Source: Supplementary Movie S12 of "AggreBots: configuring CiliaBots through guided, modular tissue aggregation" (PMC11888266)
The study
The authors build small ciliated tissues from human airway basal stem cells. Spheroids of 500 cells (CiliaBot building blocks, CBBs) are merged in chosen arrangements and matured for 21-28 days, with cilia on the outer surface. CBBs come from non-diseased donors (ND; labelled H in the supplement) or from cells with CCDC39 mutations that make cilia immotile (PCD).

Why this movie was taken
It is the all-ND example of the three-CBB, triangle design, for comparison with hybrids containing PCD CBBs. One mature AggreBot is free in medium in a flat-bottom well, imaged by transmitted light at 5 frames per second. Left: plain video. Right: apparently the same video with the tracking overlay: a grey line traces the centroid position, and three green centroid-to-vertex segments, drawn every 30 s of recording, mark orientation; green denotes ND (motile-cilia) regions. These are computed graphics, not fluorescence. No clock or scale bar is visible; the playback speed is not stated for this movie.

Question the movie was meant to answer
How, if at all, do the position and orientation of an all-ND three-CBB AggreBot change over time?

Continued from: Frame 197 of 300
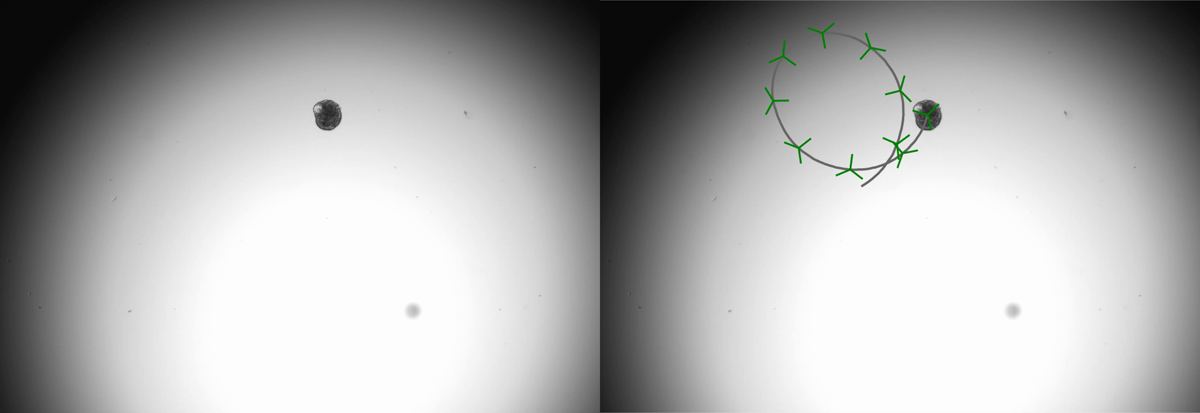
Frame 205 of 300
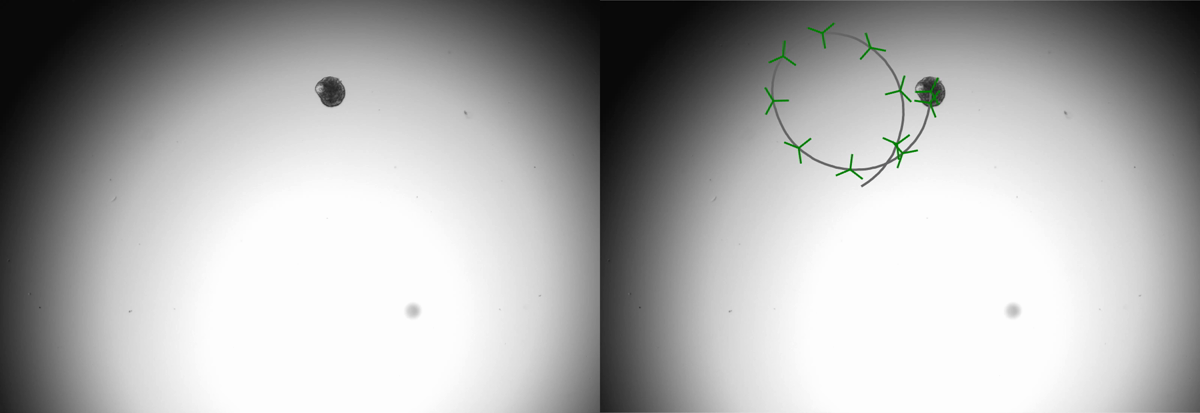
The AggreBot runs its second loop with the same ciliary thrust and torque. It swims just under 0.8 of its diameter in even steps, and its heading swings about 15 to 20 degrees counterclockwise. The pale pocket turns by a similar amount and stays a lobe on the inner flank, so thrust still appears fixed to the tissue.

The newest orientation mark lies almost two diameters past the previous one, matching the fastest parts of the first loop. By the frame count, the tissue last held this heading a little over four minutes ago, and its track now lies about one diameter to the outside.

The marks were closest together on the leg that ran roughly against this offset, as a weak, steady drift added to swimming would predict. That favours drift over a mid-loop tilt, although tilt could still contribute, and the cilia need not have weakened there.

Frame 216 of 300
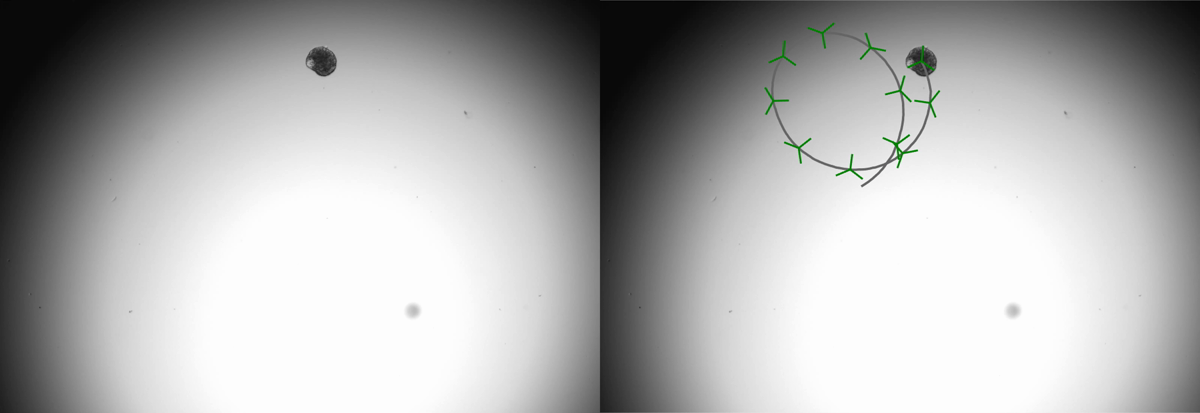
The AggreBot keeps swimming on its second loop with unchanged ciliary output. It covers about one diameter over a slightly longer interval, in even steps at the same pace as before. Its heading swings about 24 degrees, and the pale pocket and the ragged rim bump turn by the same amount, so the lobe keeps its place on the inner flank, a little forward of square to the direction of travel. The outline stays the same, and nothing suggests tumbling or a change in beating.

The tissue is now turning into the leg that ran against the loop offset the first time, which allows a test. A weak, steady drift should again slow the AggreBot and tighten its path there, with heading turning faster than the body. If speed and curvature instead hold steady, a passing disturbance such as altered floor contact or temporary flow would better explain the first loop's tight leg.

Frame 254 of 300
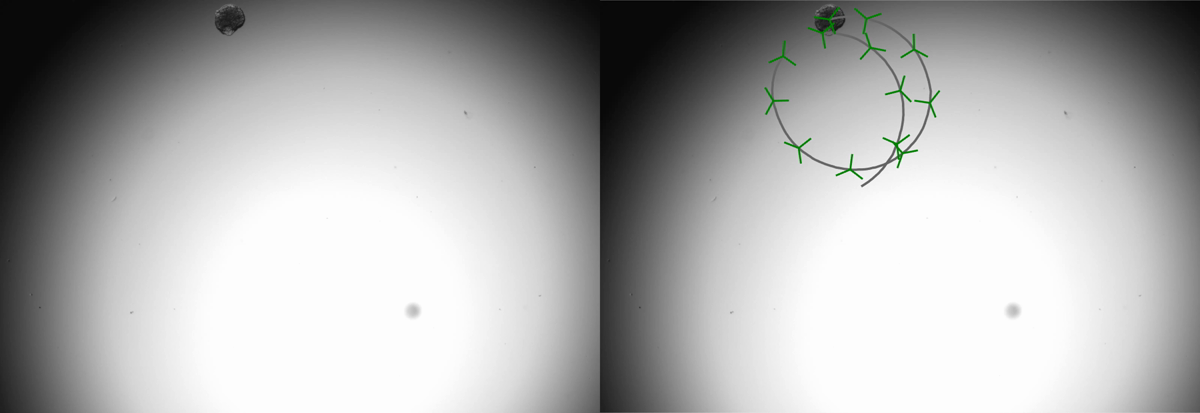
The AggreBot's cilia drive it smoothly over the top of its second loop, and so far it barely slows, against the steady-drift prediction. It covers about three and a half diameters in near-even steps, about 1.8 per 30 seconds, roughly a tenth faster than on the comparable stretch of the first loop. The heading turns a little under 80 degrees counterclockwise and the pale lobe a few degrees less, so the body's spin is unchanged.

At matched headings, the second track now lies only about 0.6 of a diameter from the first, after being about one diameter away until recently. A constant drift should preserve both offset and speed at a given heading, so my preference for steady drift looks too strong. A current that weakens with time or altered floor contact fits better, although modest changes in beating remain possible. Tilt is less attractive, because the tissue shows the same face at this heading on both passes. The tissue is only now entering the first loop's tightest leg, so the test is incomplete.

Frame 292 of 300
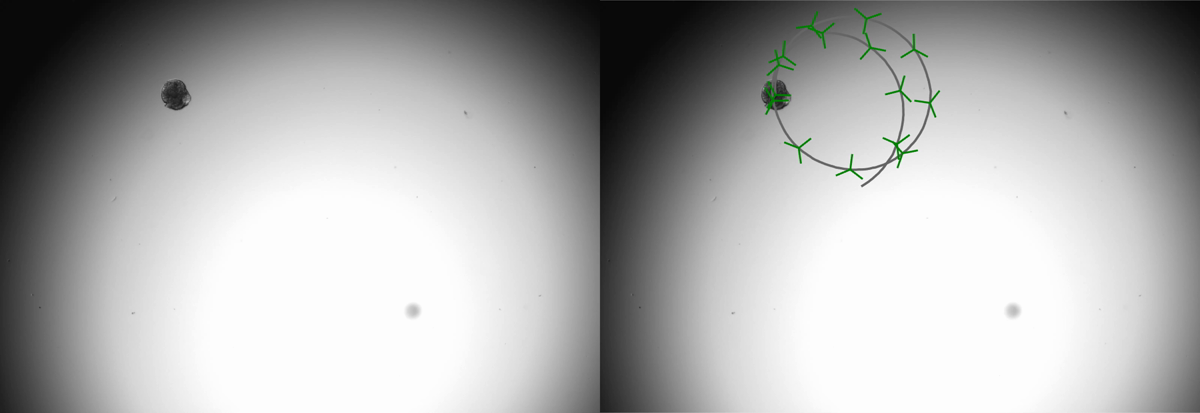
The AggreBot's cilia carry it through the leg where it slowed and tightened on the first loop, and it slows there again, but less. Speed falls from about 1.8 to 1.7 diameters per 30 seconds, roughly a 9 percent dip compared with about 14 percent the first time. It covers about 3.3 diameters while the heading turns about 80 degrees, so the arc is tighter than just before but wider than on the first pass. The pale lobe turns slightly less than the heading, as it did then, and stays on the inner flank.

The test is therefore mixed. Slowing at the same heading fits a weak drift, but a strictly constant drift would repeat the same dip, so the drift probably weakened between the two passes. The tissue looks the same at matching headings on both, which makes tilt a poor explanation for the difference; floor contact or changed beating remains possible.

Because this leg now carries the tissue farther, it erases the offset: the second track has converged almost onto the first after a little over four minutes. Roughly fixed ciliary asymmetry probably makes the loop repeat, while small disturbances shift its path. The movie cannot show whether that asymmetry comes from the triangle design or from chance differences among the building blocks.

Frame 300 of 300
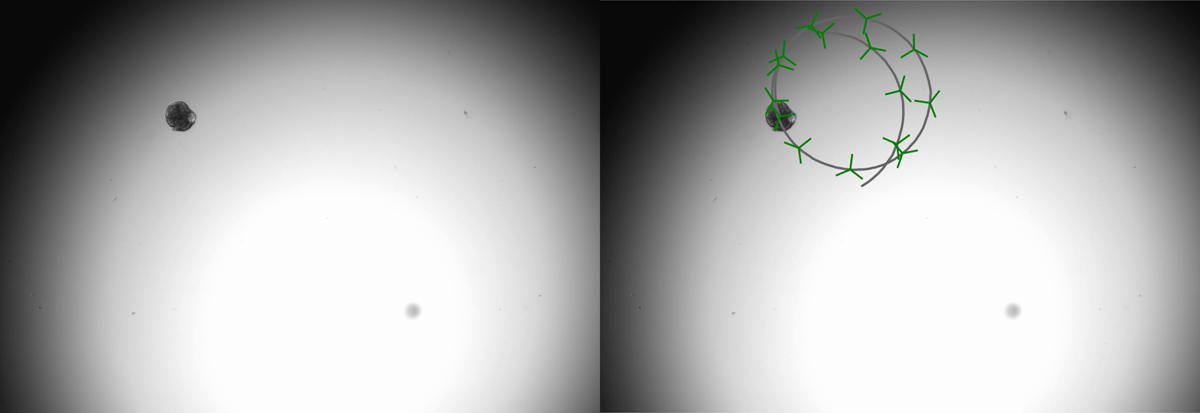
The AggreBot ends the movie swimming as it began, with ciliary thrust fixed to the body and a weak counterclockwise torque. It covers about 0.7 of its diameter in even steps; its heading, the pale lobe and the rim bump all turn roughly 15 to 20 degrees, and its centre follows the first loop's track almost exactly. A similar path at a similar heading, one circuit later, supports a stable propulsive asymmetry.

Over the recording, the tissue makes about one and three-quarter counterclockwise turns in about seven and a half minutes, by the mark-based estimate, on loops four to five diameters wide, without stopping, tumbling or reversing. Three non-diseased building blocks therefore do not cancel each other's thrust here. Uneven ciliary coverage or alignment is the likeliest source, but with cilia unresolved and only one AggreBot, the movie cannot locate it or show that the triangle design usually produces circling.

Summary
Multiciliated cells on this airway tissue probably drive its swimming: dynein-powered cilia push fluid, and the reaction moves the whole body. Three non-diseased building blocks have compacted into one nearly round AggreBot whose ciliary forces do not cancel. It swims from the first frames, averaging about 1.7 diameters per 30 s, with a weak counterclockwise torque that turns the body about 40 degrees per 30 s throughout. About 20 frames separate the 30-second marks, so the movie spans about 7.5 minutes.

The first loop, four to five diameters wide, returns to its early track by frames 171-174 (about 4.3 min). One leg, between frames 81 and 119 (about 2-3 min), is tighter because swimming slows by about 14 percent while body rotation does not. The second loop runs about one diameter outside the first (frames 197-235, about 5-6 min), slows by only about 9 percent on the same leg, and so rejoins the earlier track by frames 292-300. The tissue makes about one and three-quarter turns without stopping or visibly tumbling. Its pale pocket stays on the inner flank, so thrust appears fixed to the body, while small disturbances shift the path.

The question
Both position and orientation change continuously: this all-ND AggreBot travels in counterclockwise loops four to five diameters wide, and its body rotates with its heading about once every 4.3 minutes. The movie answers this descriptive question clearly for one AggreBot. Frames 1 and 43 show travel and turning begin, frame 161 shows the nearly closed loop, frame 197 the displaced second loop, and frame 300 its convergence onto the first. It answers the cause only partly: cilia are unresolved, so uneven ciliary coverage or alignment is inferred. In the study's companion movies, a PCD UniBot stays in place, which supports motile cilia as the motor, and an all-ND two-block AggreBot also circles counterclockwise, so circling is not special to the triangle. Without replicates, this movie cannot show what the design itself contributes.

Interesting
1. The pale pocket stays on the inner flank throughout. It may mark a fluid-filled cavity or thin epithelium with weaker ciliary thrust; its flank is clear, causation is uncertain. In another airway-cell biobot, circling bodies were less symmetric in cilia about their line of travel than straight swimmers [PMC10811512]. Mapping cilia by live labelling or post-movie acetylated-tubulin staining, with high-speed beat imaging, would test this here.

2. The slow leg recurs at the same heading but more weakly on the second loop, and body spin hardly changes on either pass. A weak drift, near 11 percent of swimming speed on the first loop and about 4 percent later, would explain much of this; floor contact or altered beating is not excluded. Tilt is less likely, because the tissue looks the same at matching headings. Tracer beads at the height of the body and beat-frequency measurement would separate them.

3. Three specks near and beside the loop creep slowly in roughly parallel directions, by 0.3 to 0.4 body diameter over the movie, while others stay fixed. Specks also creep in the well of the stationary PCD UniBot, so motile cilia are not needed for this; convection or settling is more likely than a stirred swirl. One speck shifts by about a seventh of a diameter along the direction of travel as the AggreBot passes over it (frames 121-141), so the tissue does move nearby material, by fluid drag or contact. Bead tracking close to and far from the body would tell which.

